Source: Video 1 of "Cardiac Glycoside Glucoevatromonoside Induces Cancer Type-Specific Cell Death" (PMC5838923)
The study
The authors treat cultured human cancer cells with GEV, a plant-derived cardenolide, and study its effects on proliferation, cell shape and survival. In the live-imaging series, A549 cells (human non-small cell lung cancer, adherent) are filmed untreated, with GEV, with the reference drug etoposide, or with various inhibitors.

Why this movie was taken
From the file name and supplementary list, it is the untreated control of that series (the methods describe untreated cells as DMSO vehicle). No label in the frames names the treatment, so this is likely but not certain. A single grey-scale transmitted-light field is imaged on an IncuCyte system inside a 37°C, 5% CO2 incubator; there is no fluorescent marker. Images are 3 h apart; the printed clock runs from day 0, 3:00 to day 3, 0:00. Scale bar 400 µm.

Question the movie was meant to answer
How do the number, shape and attachment of A549 cells change, if at all, over 72 h without drug?

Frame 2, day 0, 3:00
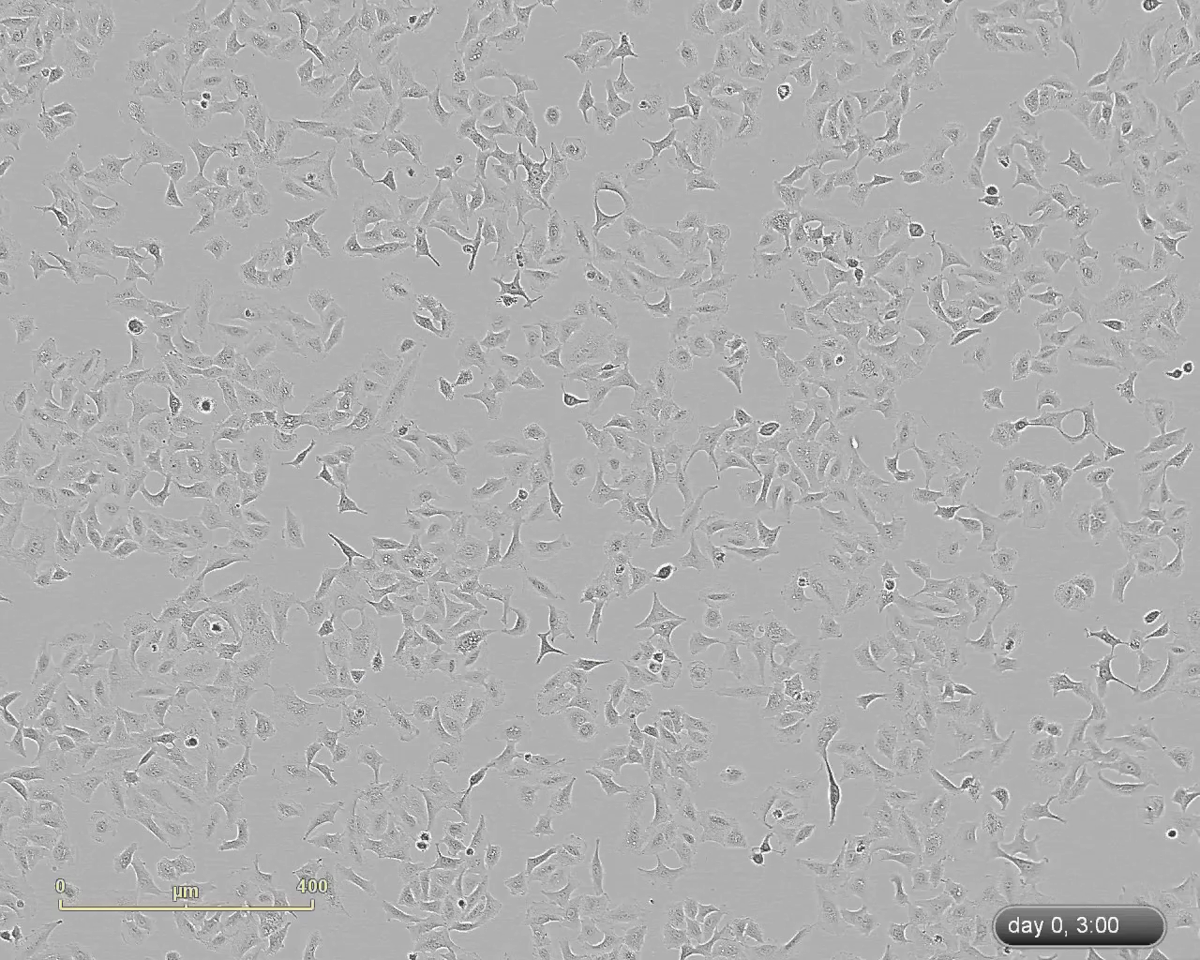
A549 cells are lung adenocarcinoma cells that grow as an adherent sheet. Integrin adhesions hold them to the plastic, actin-driven protrusions spread them flat, and mutant KRAS helps keep them cycling, with a doubling time of roughly a day in other work. Each cell's Na⁺/K⁺-ATPase maintains its ion gradients and volume, and cardenolides such as GEV bind and inhibit this pump. In what is probably the vehicle control, the pump should work normally, so the movie tests what division, spreading and adhesion do by themselves over three days.

At 3 h most cells are already firmly attached: they lie thin and low in contrast, with nuclei visible, and are polygonal, triangular or spindle-shaped with pointed protrusions. They form loose islands and chains, with broad bare substrate between them, so the population has ample room to divide and migrate. Some cells stretch in arcs around round cell-free gaps, which suggests they are under tension between their adhesions. Scattered compact, high-contrast cells have little spread area; some are probably rounded for mitosis, others poorly attached or dying, and a single unlabelled frame cannot separate these. If growth is unimpeded, cells should fill the gaps while staying attached.

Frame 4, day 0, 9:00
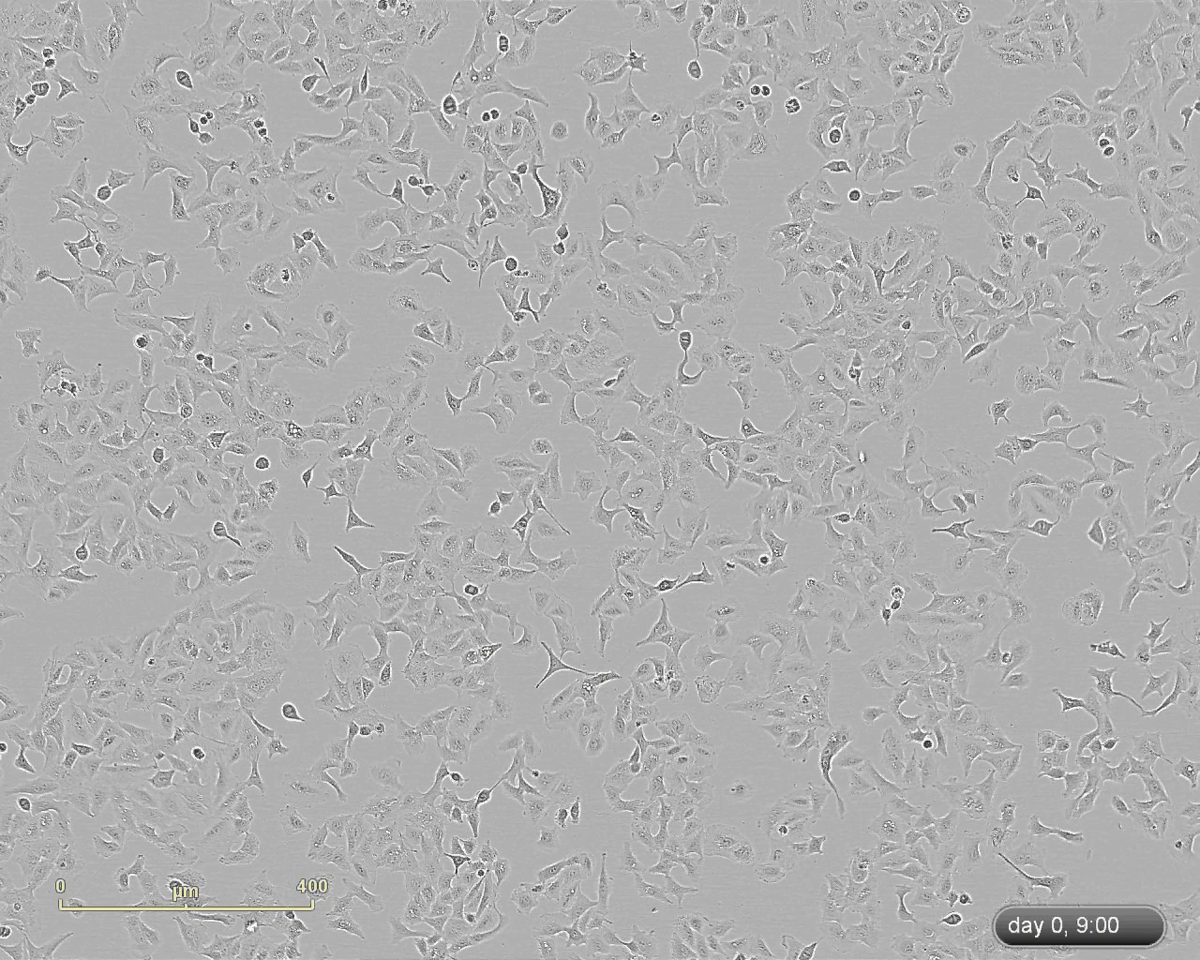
The A549 population is probably entering a phase of more frequent division while most cells stay firmly spread. More compact, sharply outlined cells now stand among the flat ones, many in close pairs of similar size, as expected of daughters just after cytokinesis. In mitosis, animal cells generally dismantle most focal adhesions and stiffen the actomyosin cortex, rounding up to give the spindle room; the daughters then rebuild adhesions and flatten. Some compact cells seen midway through this interval have given way to flat cells at about the same sites, which favours temporary rounding over detachment. At least one stays round throughout, longer than a normal mitosis, so some may be arrested or dying.

Interphase cells keep changing shape and shifting position: arc-shaped cells have opened or relaxed around some circular gaps, probably as adhesions turn over. Large bare areas remain, so any gain in number has yet to close the sheet.

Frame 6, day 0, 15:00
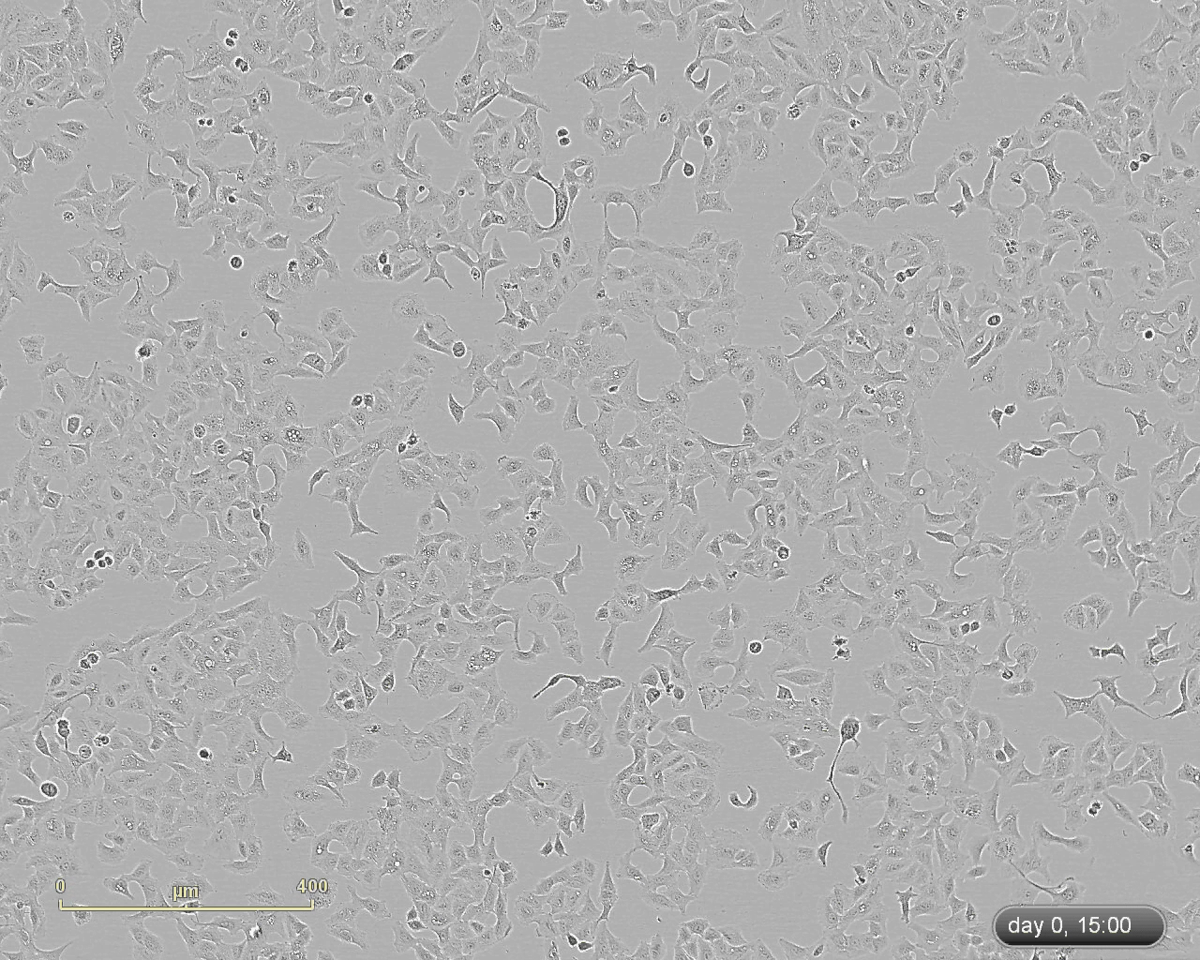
The A549 population is growing by division and respreading, with little sign of cell loss. Clustered round cells and tight pairs seen midway through this interval have mostly given way to flat cells at the same sites by 15 h, while new round cells and pairs have appeared elsewhere. That turnover fits unsynchronised cells passing through mitosis, and a few round cells now show a central bar that is probably a metaphase plate. Islands on the left are denser and more continuous, as expected if daughters rebuild adhesions beside their siblings and fill local space, though migration may contribute.

Exceptions persist: the cell that stayed round earlier is still compact, so arrest or death remains more likely than a single slow mitosis. Another cell has drawn its body into a compact mass but remains anchored by a long tail, probably through adhesions that have not released. Wide bare channels show that the sheet is far from confluent.

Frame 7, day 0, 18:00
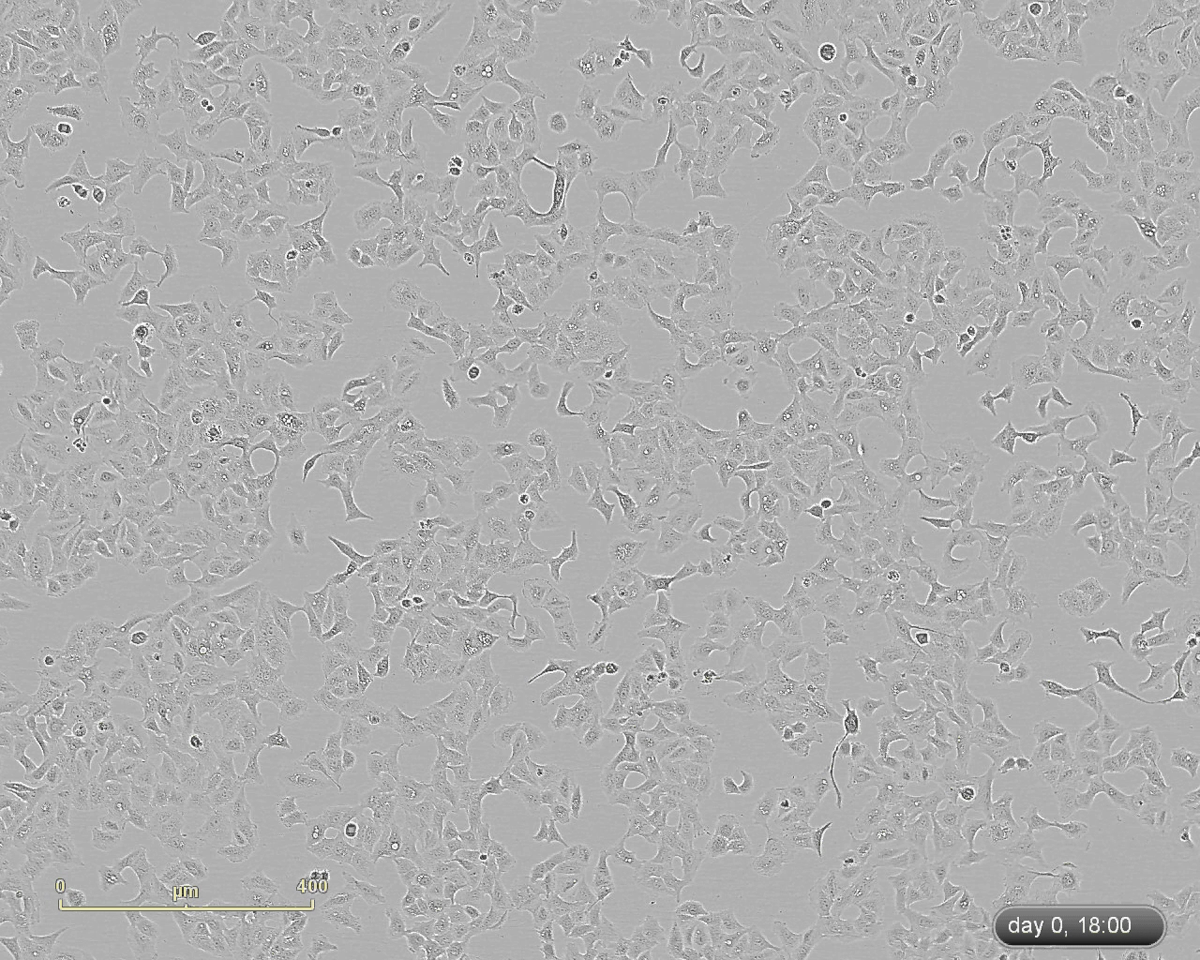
The A549 population is still turning mitoses into attached daughters, so its islands thicken while the open ground shrinks only slowly. Two tight pairs from 15 h have given way to paired, flatter cells at about the same sites, and a lone round cell has been replaced by a spread one. This fits rebuilding of integrin adhesions after division, with three hours long enough for much of the flattening. New round cells have appeared, one with a central bar that is probably a metaphase plate.

A minority do not follow this course. Inside the dense left-hand islands, a few compact cells have become coarsely granular or ragged at the rim, which suggests blebbing and death, though vacuolation is possible. The tailed cell is still tethered, its body slimmer, so it has neither released nor respread. Cells bordering round gaps remain curved along the edges, probably because cortical tension there still balances spreading.

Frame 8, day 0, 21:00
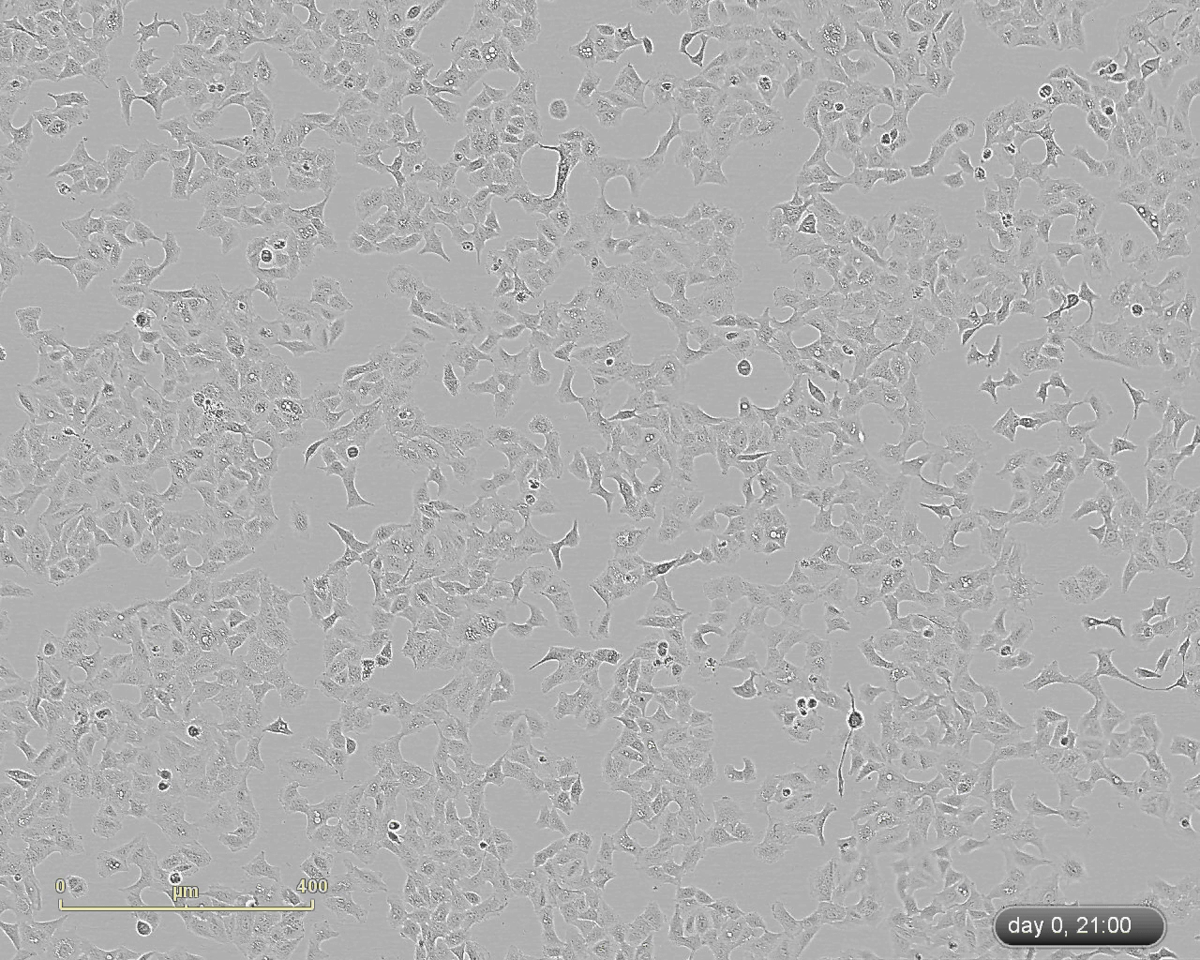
The A549 population continues to divide and respread, and this interval links individual mitoses to their outcomes. A round cell with a metaphase-like bar beside the central bare area at 18 h has given way to flat, attached cells by 21 h, as has a tight pair in the island below. Chromosome separation, cytokinesis and much of the readhesion can therefore fit within three hours. Other cells have meanwhile rounded where flat cells lay, some with a similar bar, as expected of unsynchronised cycling.

Two granular cells on the left now differ. One has become ragged clumps, favouring death and fragmentation; its neighbour stays spread with bright inclusions, so vacuolation fits better there. The tailed cell has rounded further between two opposite thin processes, so its cortex is probably contracting while its ends remain anchored.

One round gap on the left has narrowed, so spreading is winning there rather than balancing tension, as I suggested earlier. Broad channels remain open.

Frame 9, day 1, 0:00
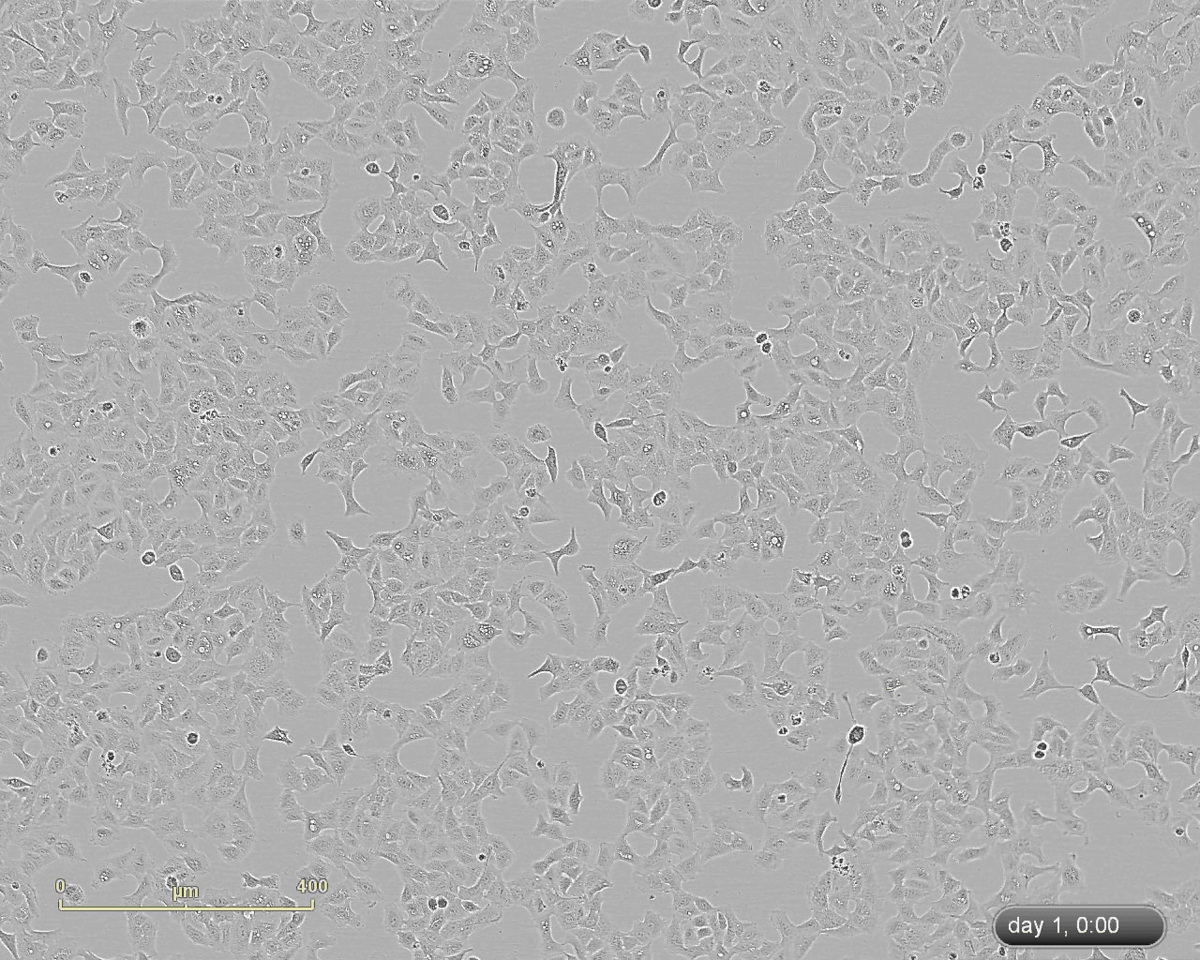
The A549 population keeps cycling at the one-day mark, with several cells caught just after cytokinesis and few lost. Tight pairs of similar-sized round cells have appeared in several islands, notably on the right and at the bottom, while pairs present at 21 h in the lower left have given way to flat cells. The metaphase-like cell alone in the central gap is gone. A flat cell now lies near its site and a tight pair sits at the gap's rim; either could be its progeny, as 3 h sampling leaves the lineage open. Below, another cell has rounded with a similar bar.

Several heavily granular cells stay spread, favouring vacuolation over death. Near the tailed cell, by contrast, a compact cluster has become granular material and small clumps, probably including dying cells. The tailed cell still holds by its processes, its body fuller and more oval, so it is neither released nor respread. The broad channels have narrowed little, so division is still mainly thickening the islands.

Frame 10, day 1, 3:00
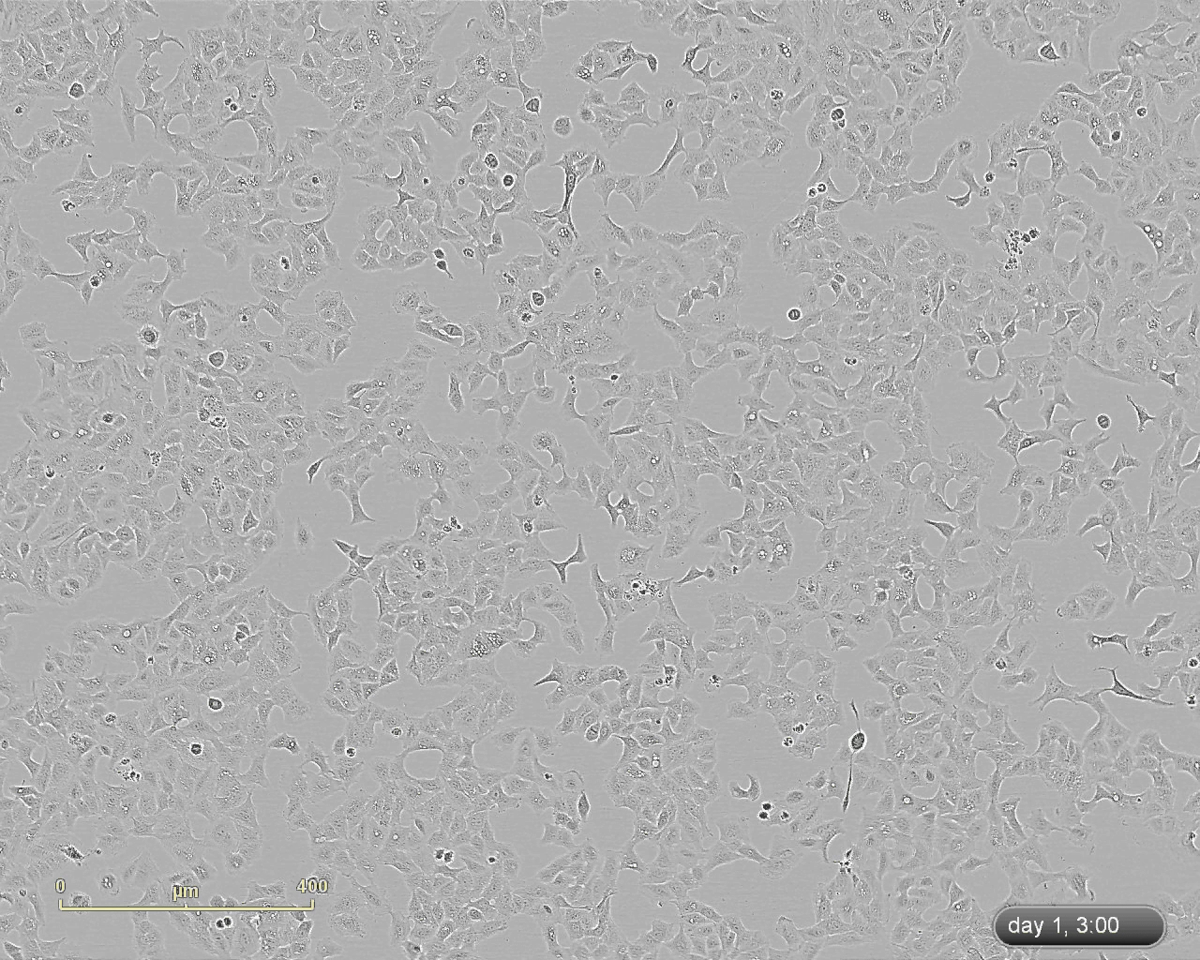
The A549 population continues to divide and respread while losing a few cells, so the balance still probably favours growth. The tight pair at the rim of the central gap has given way to flat cells, as expected if the daughters rebuilt their adhesions. A round cell with a metaphase-like bar now stands nearby; it is probably a neighbour entering mitosis, because fresh daughters would need to pass through another cell cycle first. At the edge of an island to the left, a tight pair occupies roughly the place of a pointed flat cell. If this is the same lineage, rounding and division both fit within 3 h. One of the pair still has a tapered process, perhaps a retained attachment or early respreading.

On the right, a compact cluster has broken into scattered granular fragments, which favours death over division; apoptosis is plausible but unmarked here. The tailed cell remains tethered, without respreading. Broad channels persist, so density still limits few cells.

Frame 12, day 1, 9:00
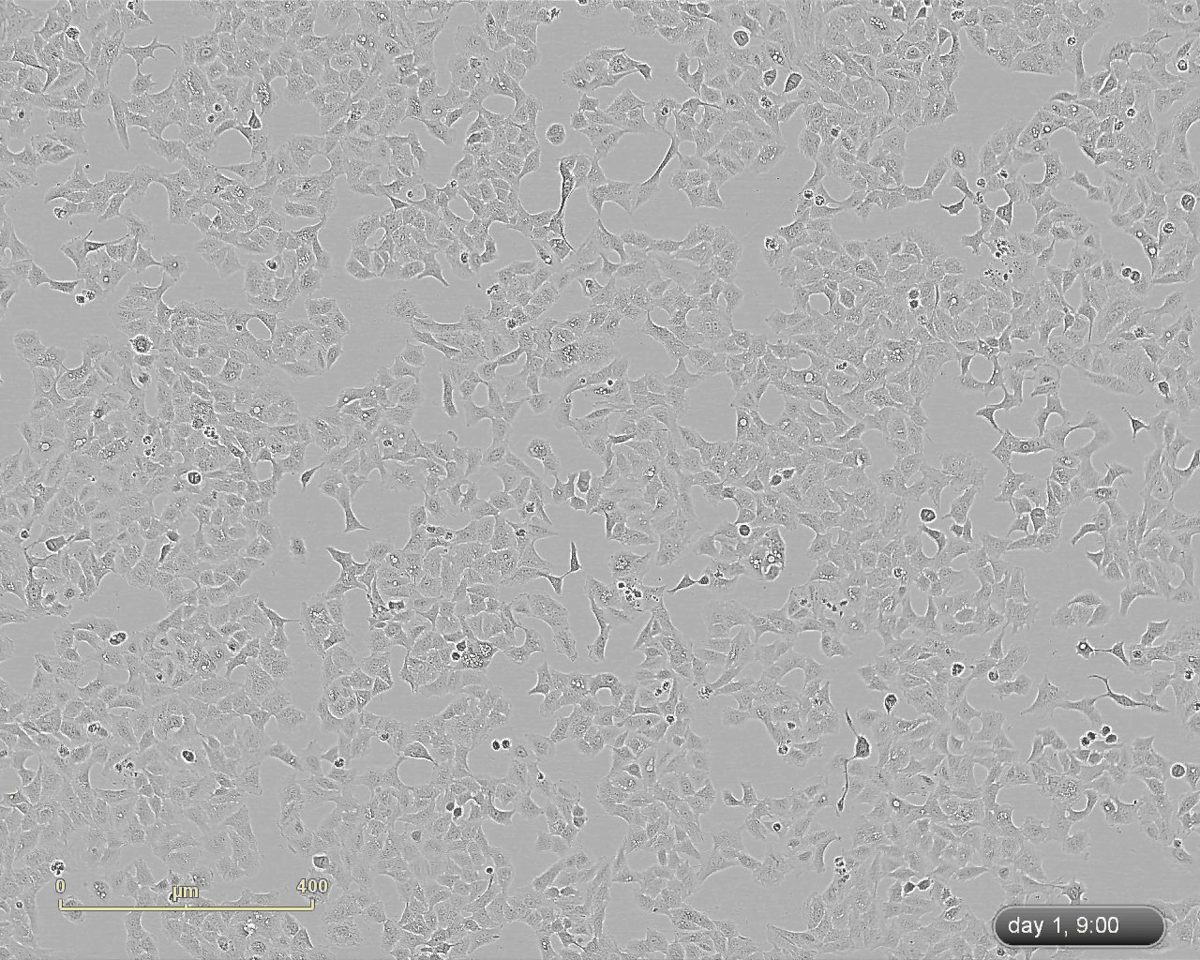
The A549 population keeps turning over mitoses, with one cell's division now bracketed. At the edge of an upper-left island, where only flat cells lay at day 1, 3:00, a rounded cell with a divided, anaphase-like interior stood three hours later, and by 9:00 flat cells occupy that site. Rounding, probable chromosome separation and respreading can thus all fit within six hours. The metaphase-like cell in the central gap has also gone, with flat cells near its site. New mitoses are starting: a round cell on the left shows a central bar, and a cluster of about four similar round cells on the lower right probably represents two neighbouring divisions.

Other fates persist. A large compact cell on the left stays round throughout, far longer than those mitoses, so arrest is plausible. The heavily granular cells remain spread, further favouring vacuolation over death. The tailed cell's body has become more angular, perhaps early respreading, but it remains tethered. The long channel at the left edge has lost nearly half the bare area it had at day 1, 3:00, so island margins are advancing there; the other main channels are still open.

